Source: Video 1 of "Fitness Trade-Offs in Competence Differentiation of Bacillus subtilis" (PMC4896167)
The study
The authors compare B. subtilis cells that have or have not entered the K-state (the state of competence for DNA uptake), with and without antibiotics, using time-lapse microscopy and competition experiments.

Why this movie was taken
It follows individual cells around a transient ampicillin treatment (ampicillin inhibits cell wall synthesis). Strain BD2711 carries PcomK-gfp; GFP is shown in orange and marks K-state cells, merged on grey DIC. The GFP is stable, so orange may remain in cells already leaving the K-state. Cells were grown to 2 h after entry into stationary phase, diluted and placed under a gel in a flow chamber. Medium with 0.5 mg/ml ampicillin flowed for 1 h, then medium without antibiotic. Single panel. The methods give one image every 10 min for up to 24 h; no clock or scale bar is visible in the frames seen. Unsure: the file has no descriptive caption, so the antibiotic is inferred from file order; whether the first frame is before, during or after treatment is not stated.

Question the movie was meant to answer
What happens to orange and non-orange cells around transient ampicillin exposure, and does it differ between them?

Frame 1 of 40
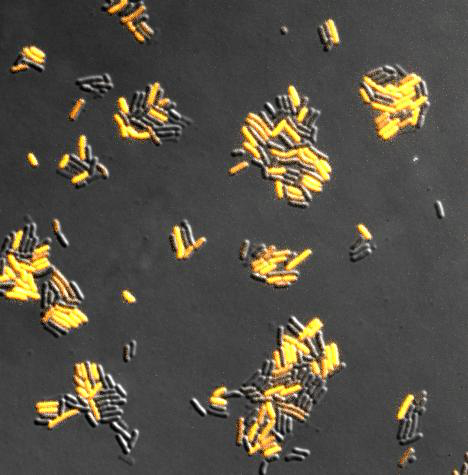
This is a genetically uniform *Bacillus subtilis* population that has split into two physiological states. ComK, the master regulator of competence, activates its own promoter. Other work shows that when ComS shields ComK from MecA/ClpCP proteolysis, chance fluctuations can push a cell past a threshold into the K-state, where it builds DNA-uptake machinery and stops growing and dividing, partly through ComGA. Ampicillin blocks the penicillin-binding proteins that cross-link peptidoglycan. It mainly kills cells that are enlarging their walls, because autolysins keep cutting while repair fails. The experiment therefore asks whether K-state arrest protects cells through the drug pulse, and at what cost to regrowth afterwards.

At this point both states coexist at close quarters: PcomK-GFP is strong in a large minority, perhaps near half, of the rods and undetectable in their immediate neighbours, as expected of a switch-like choice made cell by cell. Brightness varies among expressing cells, probably reflecting different times of entry or GFP left over after exit. Nearly all cells of both types are intact rods, mostly in side-by-side clusters, without obvious bulging or widespread lysis. Wall damage is thus not yet evident, but one frame cannot show who is growing or whether ampicillin has already arrived.

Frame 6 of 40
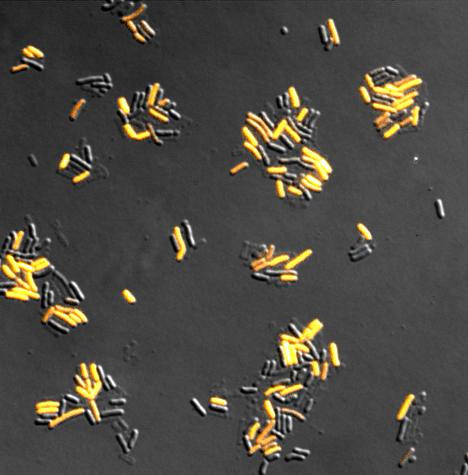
The cells are now lysing, one by one rather than together, which fits ampicillin acting on walls that autolysins keep cutting. Many rods fade to faint, flattened ghosts, leaving gaps in the clusters, while others stay intact and show no clear growth. If frames are 10 min apart, this spans about 50 min, close to the drug pulse, though its timing remains inferred and stationary-phase autolysis could contribute.

K-state cells are not immune. A lone expressing rod loses all its PcomK-GFP within one frame interval while its rod shape stays sharp, and only in the next frame does it flatten to a faint outline. Stable GFP cannot vanish that fast by K-state exit, and bleaching would dim neighbours too, so the membrane probably ruptured and leaked its contents before the wall remnant flattened. In the small cluster beside it, an expressing cell instead shrinks to debris within one interval, so some walls give way almost at once. From now on, a dark rod may be a dead former K-state cell.

Non-expressing cells are dying somewhat faster: about three tenths of their initial area has been lost, against roughly a sixth for K-state cells. That suggests a short delay in K-state lysis rather than protection, and area is only a proxy for cell number.

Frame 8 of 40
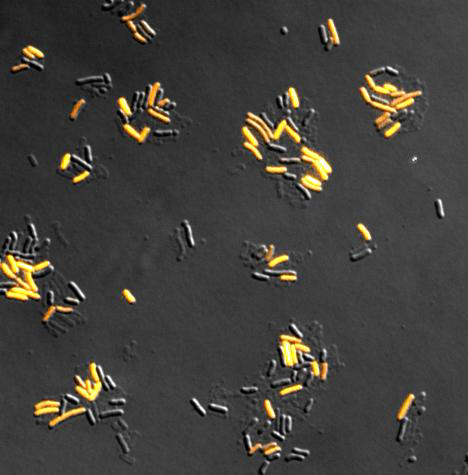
Lysis now sweeps through many K-state cells, and their short lead disappears: roughly two fifths of the starting cell area has been lost in each state. At least a dozen expressing rods lose their PcomK-GFP, some beside non-expressing cells that remain intact. In one adjacent pair the expressing cell collapses to debris while its dark partner keeps its shape, and a bent expressing rod becomes a ghost beside another surviving dark cell. Non-expressing cells also lyse, so neither state decides the outcome alone.

One expressing rod at a cluster edge shows the order: it first loses GFP but keeps a faint outline, then shrinks to a trace. This supports membrane rupture and leakage before the remaining wall breaks down. Deaths stay scattered, probably reflecting differences in accumulated wall damage. Intact cells show no clear elongation, so wall turnover by autolysins may be enough to kill, even after drug removal; stationary-phase autolysis remains possible. Intact cells have escaped lysis so far, but only regrowth would show viability.

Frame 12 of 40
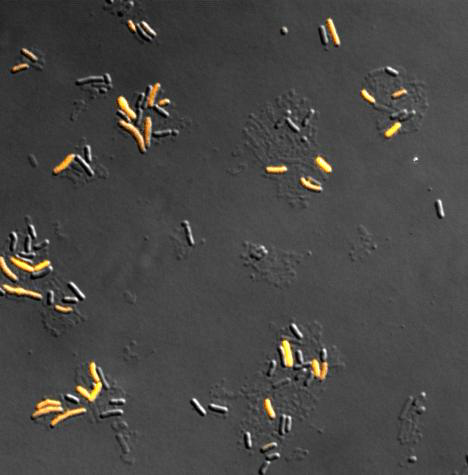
Lysis continues in both states, but a few expressing cells have begun to elongate. In the largest cluster, PcomK-GFP cells fall from more than a dozen to about three, and one member of a tight pair lyses against its intact neighbour. A non-expressing rod dies just before the expressing rod beside it, and one small group is wiped out, so K-state offers no reliable shelter.

The growing cells change the picture. One expressing rod next to dark neighbours nearly doubles in length without a visible septum while its GFP dims, as expected if a stable reporter is diluted by new volume. Long expressing rods in two other clusters suggest the same. These cells are probably making wall again, perhaps after ampicillin washout, and may be leaving the K-state, although delayed division or residual drug could also explain the missing septa. Isolated non-expressing survivors keep their length: they are either dormant or dead but intact. Elongation shows activity, not yet lasting recovery.

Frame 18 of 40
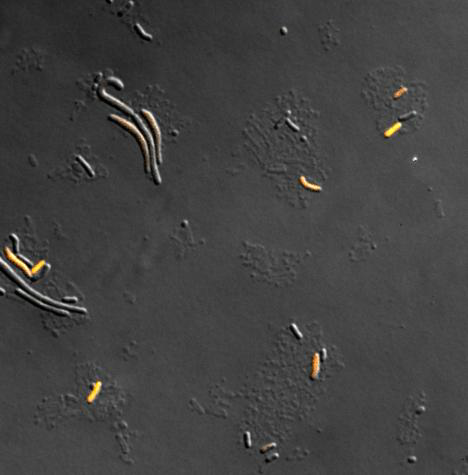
Growth is now confined to a few survivors with PcomK-GFP history, while lysis continues in both states. The clearest case is a club-shaped, brightly expressing rod that lengthens about fivefold in the last five intervals, bends into a hook and becomes GFP-negative without leaving a ghost. A stable reporter spread through that much new volume would dim about as seen until it falls below the display's lower limit, so this is dilution in a growing former K-state cell, not leakage. Two expressing rods in the cluster at the field's edge do the same; one loses a swollen, GFP-bright end segment but survives beyond it, suggesting separate compartments. Joints in the hooked filament hint that septa are beginning to form. In other work, ComGA restrains elongation and ComGA and Maf restrain division for more than 90 min after dilution into fresh medium (PMC4474612); residual ampicillin or wall damage could also delay septation.

Elongation does not ensure recovery. The first rod seen to elongate lyses soon after nearly doubling, and the two expressing filaments flanking the hooked one stop lengthening while still faintly fluorescent. Many other expressing cells lyse, including one of a bright end-to-end pair. No non-expressing rod that I can follow elongates, so K-state history may favour recovery despite heavy killing; completed division remains unproven.

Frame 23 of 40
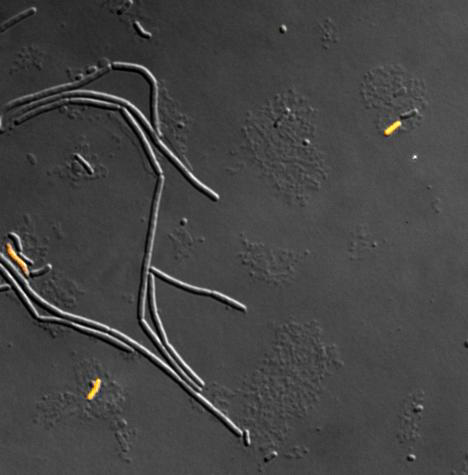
Regrowth now includes division, and the dividing lineages I can follow come from K-state cells. The GFP-negative filaments, which earlier carried visible PcomK-GFP, become long chains of cells with joints and sharp kinks where septa have probably formed. The hooked lineage gains roughly sixfold in total length in five intervals, about one doubling every 20 min if frames are 10 min apart, so wall synthesis has recovered. The sister cells stay attached, as when septum-splitting autolysins lag behind growth.

Recovery is not uniform. The two stalled filaments flanking that chain's founder lyse one after the other, perhaps because their damaged walls could not support renewed growth. Having stopped elongating, they could no longer dilute their GFP, so faint fluorescence here marks stalled growth rather than a different origin from the dark chain. In the chain from the field's edge, one cell almost vanishes as it swings onto a diagonal, but it returns longer one frame later: a DIC orientation effect, not lysis.

Bright K-state rods keep dying, leaving three, and several short non-expressing rods also lyse. K-state history therefore does not guarantee recovery, yet no non-expressing rod that I can follow regrows. Dormancy and death remain indistinguishable in the unchanged rods.

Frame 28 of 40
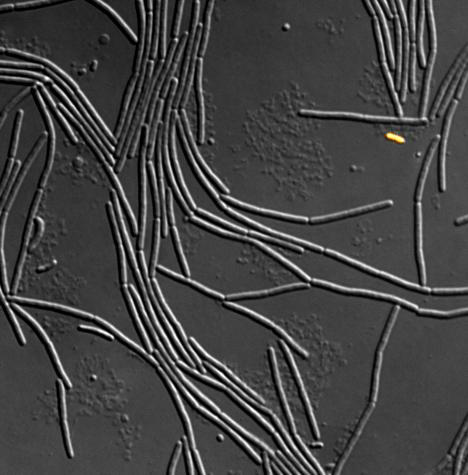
The recovered lineages now multiply fast, while K-state cells nearly vanish. GFP-negative chains elongate along their length and subdivide into short cells, so wall synthesis and septation are both working. Total chain length rises severalfold, although some chains enter from outside. Because sisters stay attached, growth pushes the chains to buckle at septa and fold into parallel bundles. Near one sharp kink a chain seems to come apart, probably as autolysins open a weakened septum. A diagonal stretch briefly fades and returns, a DIC orientation effect rather than lysis.

Two of the three bright rods lose their PcomK-GFP within one frame, probably by rupture. At the same step the last bright rod's dark partner and another short non-expressing rod lyse, so deaths continue in both states well into regrowth. The last rod keeps its GFP and length and merely turns as a chain arrives. Its membrane is probably intact and it is still arrested, but viability is unproven. The chains that began inside the field descend from former K-state cells although they are now dark, while the original state of the chains entering from outside is unknown.

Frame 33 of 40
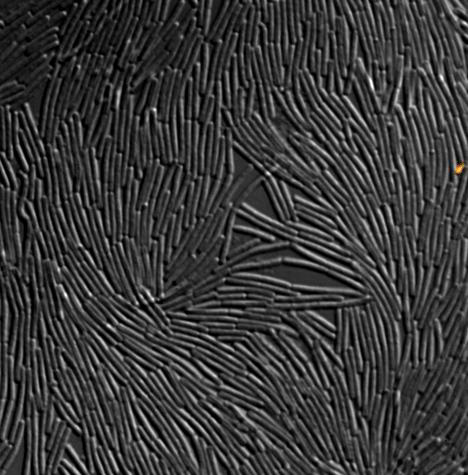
The survivors' GFP-negative descendants now multiply exponentially, and the recovered lineages form an almost continuous sheet. Cells lengthen and septate throughout the chains, and many are shorter than before, so division has caught up with growth. Crowded chains align into side-by-side bundles, and where growth pushes them together they bend into fans around a few convergence points. Low-contrast diagonal patches mainly reflect DIC orientation. I see no widespread lysis among these descendants, suggesting that their newly made walls are sound.

The last bright K-state rod does not elongate while I can follow it; it turns, then abruptly disappears as chains sweep its spot. Rupture or displacement could explain this. Soon afterwards a faint PcomK-GFP trace touches the nearby field edge for two frames, and a bright spot then appears there among the packed cells. This sequence suggests that an already expressing cell moved in, either the same rod carried out and back or another survivor, rather than a cell that had newly entered the K-state. The expanding lineages otherwise stay dark, as expected if fresh medium and pheromone washout keep ComK low. Arrested cells thus become numerically negligible, whatever their viability.

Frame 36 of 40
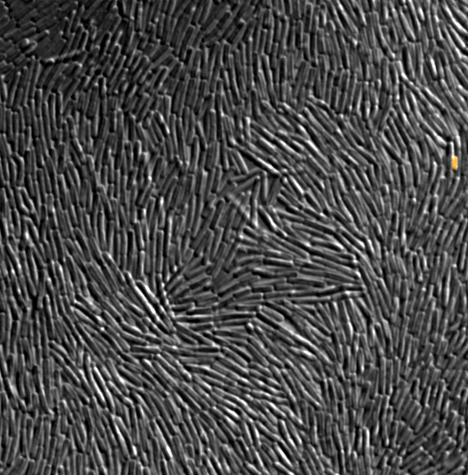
The GFP-negative descendants close the last gaps in their sheet and change how they grow: division now outpaces elongation. Where long, smooth chains fanned out three frames ago, the same regions hold much shorter rods, many staggered out of line with their neighbours, and the open pockets between fans nearly fill. Septation is therefore working fully, and the ampicillin-era filamentation leaves no visible trace. The shortening probably marks slowing growth as crowding limits nutrients; in other work, poorer nutrition makes *B. subtilis* divide at smaller size. Sister cells also seem to be separating, perhaps because autolysins cleave their septa, although pressure could break chains too.

The lone PcomK-GFP cell at the right edge swings into line with its neighbours but neither lengthens nor clearly dims. Because it arrived already bright and stays that way, it is more likely an arrested survivor than a new K-state cell. Its membrane is probably intact, but viability remains unproven. No other cell visibly switches on PcomK, so crowding has not yet produced a new competent subpopulation.

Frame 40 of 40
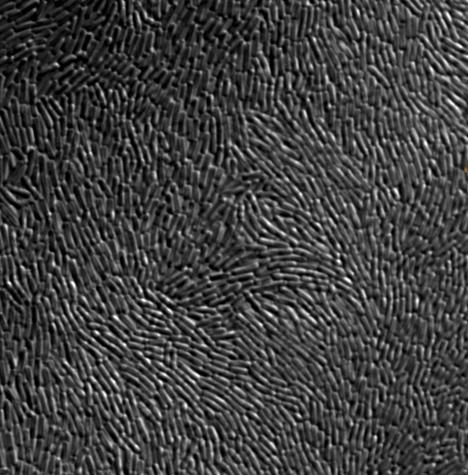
The GFP-negative descendants now divide faster than they elongate, and their growth appears to be slowing. Throughout the sheet, the rods become shorter and more numerous, including in the central fan, where long cells give way to rows of short ones. Expansion still pushes the rods early on, bending this fan into an arc and closing the remaining gaps, but the cells shift much less by the last step. Reductive division on nearing stationary phase probably explains this, with crowding limiting nutrients; mechanical confinement could also slow movement.

The lone PcomK-GFP cell is pushed to the field's edge, where only a faint trace remains. Its apparent dimming cannot be read as K-state exit or lysis, because most of the cell may lie out of view.

No new cell visibly activates PcomK, perhaps because competence needs longer or flow removes the pheromone. Ampicillin probably killed cells in both states, and a few regrowing lineages replaced the population. The founders that could be followed inside this field had K-state history, but chains also came from outside, so whether that history helped survival needs counts over more fields.

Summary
ComK's self-activation divides genetically identical *B. subtilis* into K-state cells, marked by PcomK-GFP, and non-expressing neighbours. At the start (0 min, assuming 10 min per frame), both types are mostly intact. By 50–70 min, scattered cells of both types lyse. K-state cells begin slightly later, but by 70 min roughly two fifths of the starting cell area is lost in each state. This fits ampicillin blocking peptidoglycan cross-linking while autolysins keep cutting, although the drug's timing is inferred. Some K-state cells lose GFP before their outlines flatten, as expected if the membrane ruptures first.

From about 90 min, a few GFP-expressing survivors elongate and dim by diluting stable GFP, while other cells keep dying. Some of these stall or lyse, but others become GFP-negative filaments and, by 220 min, dividing chains; only three bright K-state rods remain. By 320 min, multiplying chains, some from outside the field, form a nearly continuous sheet. By 390 min, short rods fill it as division outpaces elongation, probably because nutrients are limiting. No clear new K-state subpopulation appears. Arrest alone thus did not prevent killing, and a few regrowing lineages replaced the population.

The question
The movie answers this partly. Most cells of both types lyse (frames 6–23), so the K-state gives no absolute protection and at most a brief delay. The states differ more in regrowth. Several expressing cells elongate and dim (frames 9–18), whereas no traceable non-expressing rod does, and the founders of the chains arising inside this field all had visible PcomK-GFP earlier. K-state history does not guarantee success: other elongating cells lysed, including two filaments that stopped growing before their GFP was fully diluted (frames 16–22). A few bright rods also remained intact without growing, as did several non-expressing rods, and intactness does not prove viability. Founders are few and the chains from outside are of unknown origin. Whether survival or regrowth differs between states therefore needs per-cell counts, more fields, a marked drug interval and an untreated control.

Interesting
1. Cells keep lysing beyond 220 min, when neighbours are already dividing. Accumulated wall damage or unchecked autolysins might kill after washout. I am confident of the late deaths, but not of the cause. Autolysin mutants (*lytC*, *lytF*), a membrane-integrity dye and untreated controls would test this.

2. Regrowing survivors first form long filaments, then chains, and finally short rods. Septation may lag behind wall growth because of ComGA/Maf inhibition, which in other work restrains K-state cells for more than 90 min after dilution into fresh medium (PMC4474612), or because of residual drug or wall repair. The sequence is clear; its cause is not. FtsZ and membrane markers in wild-type, *comGA* and *maf* strains, with and without ampicillin, could separate these options.

3. Small round bodies persist among the ghosts (frames 8 and 23), at least one from the first frame. They could be wall-deficient cells, spores, upright rods or debris. My confidence that they are living cells is low. Membrane and DNA dyes, z-stacks and osmoprotective medium would help, with spore markers as a control.

